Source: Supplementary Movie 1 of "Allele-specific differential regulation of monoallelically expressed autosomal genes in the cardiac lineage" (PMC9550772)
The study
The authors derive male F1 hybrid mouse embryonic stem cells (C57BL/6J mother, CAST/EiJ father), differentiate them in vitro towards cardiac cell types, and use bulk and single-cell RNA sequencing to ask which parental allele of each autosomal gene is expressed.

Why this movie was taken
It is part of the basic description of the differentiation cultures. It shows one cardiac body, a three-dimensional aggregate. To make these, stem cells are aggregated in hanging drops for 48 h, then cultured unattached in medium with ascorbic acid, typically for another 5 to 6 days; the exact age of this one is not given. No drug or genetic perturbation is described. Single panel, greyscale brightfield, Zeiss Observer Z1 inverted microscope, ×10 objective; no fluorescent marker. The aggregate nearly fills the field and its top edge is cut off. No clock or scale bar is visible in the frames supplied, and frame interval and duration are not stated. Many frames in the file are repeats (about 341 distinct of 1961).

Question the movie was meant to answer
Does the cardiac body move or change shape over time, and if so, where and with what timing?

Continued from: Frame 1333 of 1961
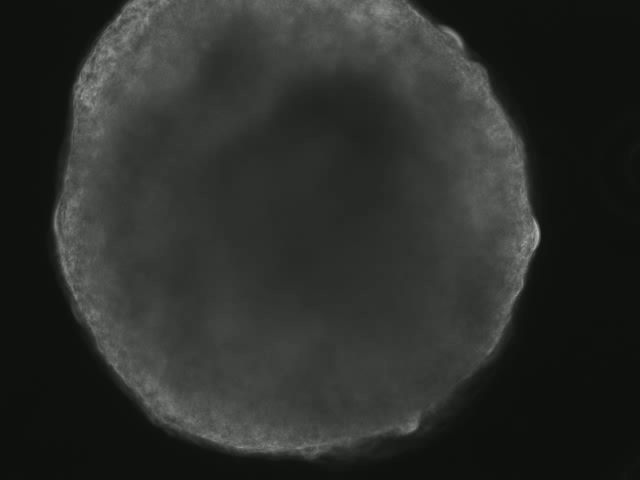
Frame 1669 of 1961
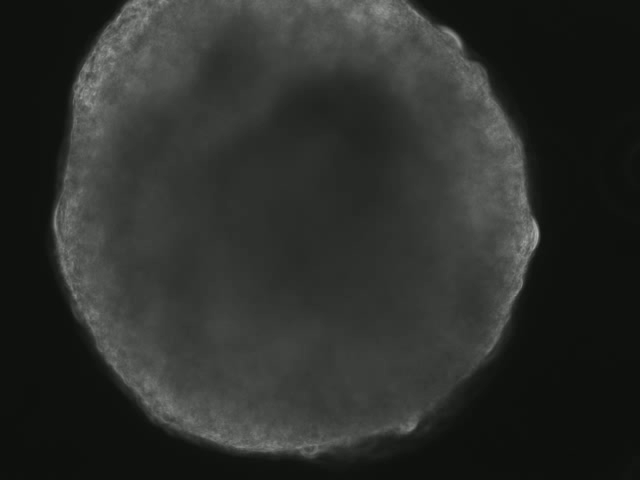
The cardiac body is still beating in its original pattern, so its cardiomyocytes probably remain well coupled and can still relax between beats. Its border and both flank bulges match frame 1333 almost exactly, showing no remodelling.

In the latest cycle, the tissue settles very slightly after frame 1633 and rests through frame 1647. By frame 1655 the close-up flank has moved in and straightened, the opposite flank has moved outward by less, and the low bulge is back. This shape is nearly unchanged at frame 1660, then recoils quickly by frame 1665 and almost fully by frame 1669. The apparent hold need not be sustained shortening, because each distinct image lasts about six file frames on average.

Ten beats follow the one seen at frame 1319, ending with this one, with none missing or extra. Their spacing averages 33–34 frames, the same as in the preceding stretch. The pacemaker-like cells have therefore settled at a rate slightly faster than at the start, with no sign of a slowdown.

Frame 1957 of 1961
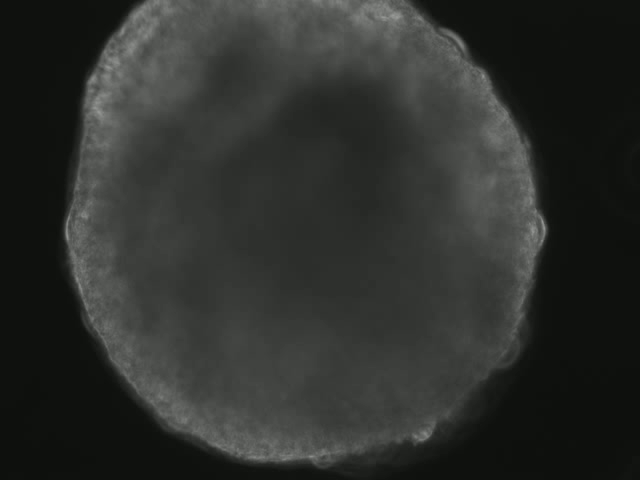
The cardiac body is caught contracting again near the end of the movie, so its cardiomyocytes have kept beating as a coupled group with no visible fatigue. It is still contracted at frames 1921–1925, recoils by about frame 1935 and rests through frame 1953. By frame 1957 the close-up flank has moved in and straightened, the opposite flank has moved outward by less, and the low bulge is back. The body narrows slightly at the flank bulges while swinging. The switch from rest to contraction fits between two successive images, about six file frames, and is quicker than the recoil, as expected when synchronised shortening gives way to calcium clearance and passive settling.

Nine beats follow the one at frame 1655, ending with this one, and their spacing averages about 33 frames, against about 36 early on. The pacemaker-like cells have therefore kept their slightly faster rate to the end. The contraction moves the close-up flank as far as at the start, so the faster pace has not visibly weakened the beat. The movie shows recurrent beating, but not where the muscle lies or excitation starts.

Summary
The cardiac body is a cohesive aggregate in which spontaneously active, coupled cardiomyocytes probably shorten together and drag passive tissue with them. In such muscle generally, pacemaker-like cells depolarise to threshold, gap junctions spread excitation, and calcium triggers sarcomere shortening. None of these steps is visible here.

Each beat draws the close-up flank inward by about 2–3% of the body's width, swings the body, narrows it by about 1% at the flank bulges, and pushes out a low bulge on the opposite lower margin. Shape recovers within roughly 5–10 frames, then the whole body settles, probably passively.

The body beats 58 times, from frame 5 to frame 1957, with no missed or extra beat. The cycle shortens from 36 frames at the start to about 33 from roughly frame 1000 onward. The beat pattern and overall form persist, although the body slowly turns by about 1.3 degrees. Real rate and duration remain unknown.

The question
The movie answers this partly. It clearly shows that the cardiac body moves and changes shape repeatedly: compare rest at frames 73, 145, 209 and 1953 with contraction at frames 77, 149, 221 and 1957. The rhythm is steady throughout, with brief beats and longer rests, but only in file frames. Each distinct image lasts about six frames, so beat-to-beat irregularity smaller than that cannot be judged, and images that catch the onset are smeared by the movement.

The largest outward displacement of the outline is at the opposite lower margin, about 4% of the body's width, where the low bulge appears; the close-up flank moves inward by somewhat less, and the margin below it moves least. Swinging, tilting and dragged tissue prevent any of these sites from being identified as muscle. The upper edge is cropped, and the origin of excitation stays hidden. Beating cardiomyocytes are the best explanation, without molecular confirmation.

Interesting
The beat interval shortens by roughly 7%, mostly between about frames 700 and 1000, and then holds. This is secure if playback timing is uniform. Warming on the stage could cause it, since stem-cell-derived human cardiomyocytes beat faster when warmer (PMC10098744), or pacemaker currents could have changed. Recording with timestamps at controlled temperature, then adding the HCN blocker ivabradine, which slows mouse stem-cell-derived cardiomyocytes engineered to make extra HCN4 (PMC4575154), would help separate these.

The aggregate slowly rotates by about 0.8 degree by frame 350 and 1.3 degrees by about frame 700, then stops turning while it still beats. Asymmetric beats may ratchet a loosely resting body until it finds a stable seat, or it may simply settle after handling. The rotation is secure but its cause is not. Stopping contraction with blebbistatin while tracking surface marks would test this.

The same low bulge accompanies every well-resolved beat, and it is a rounded lobe that slides out from behind the margin at a different focus. The projected outline grows by 1.5–2% as it emerges. That fits tilting that brings deeper tissue into view, but muscle squeezing softer tissue outward is also possible. Recurrence is secure; mechanism is a guess. Fast three-dimensional calcium imaging, followed by troponin T staining of the same body, could distinguish these.

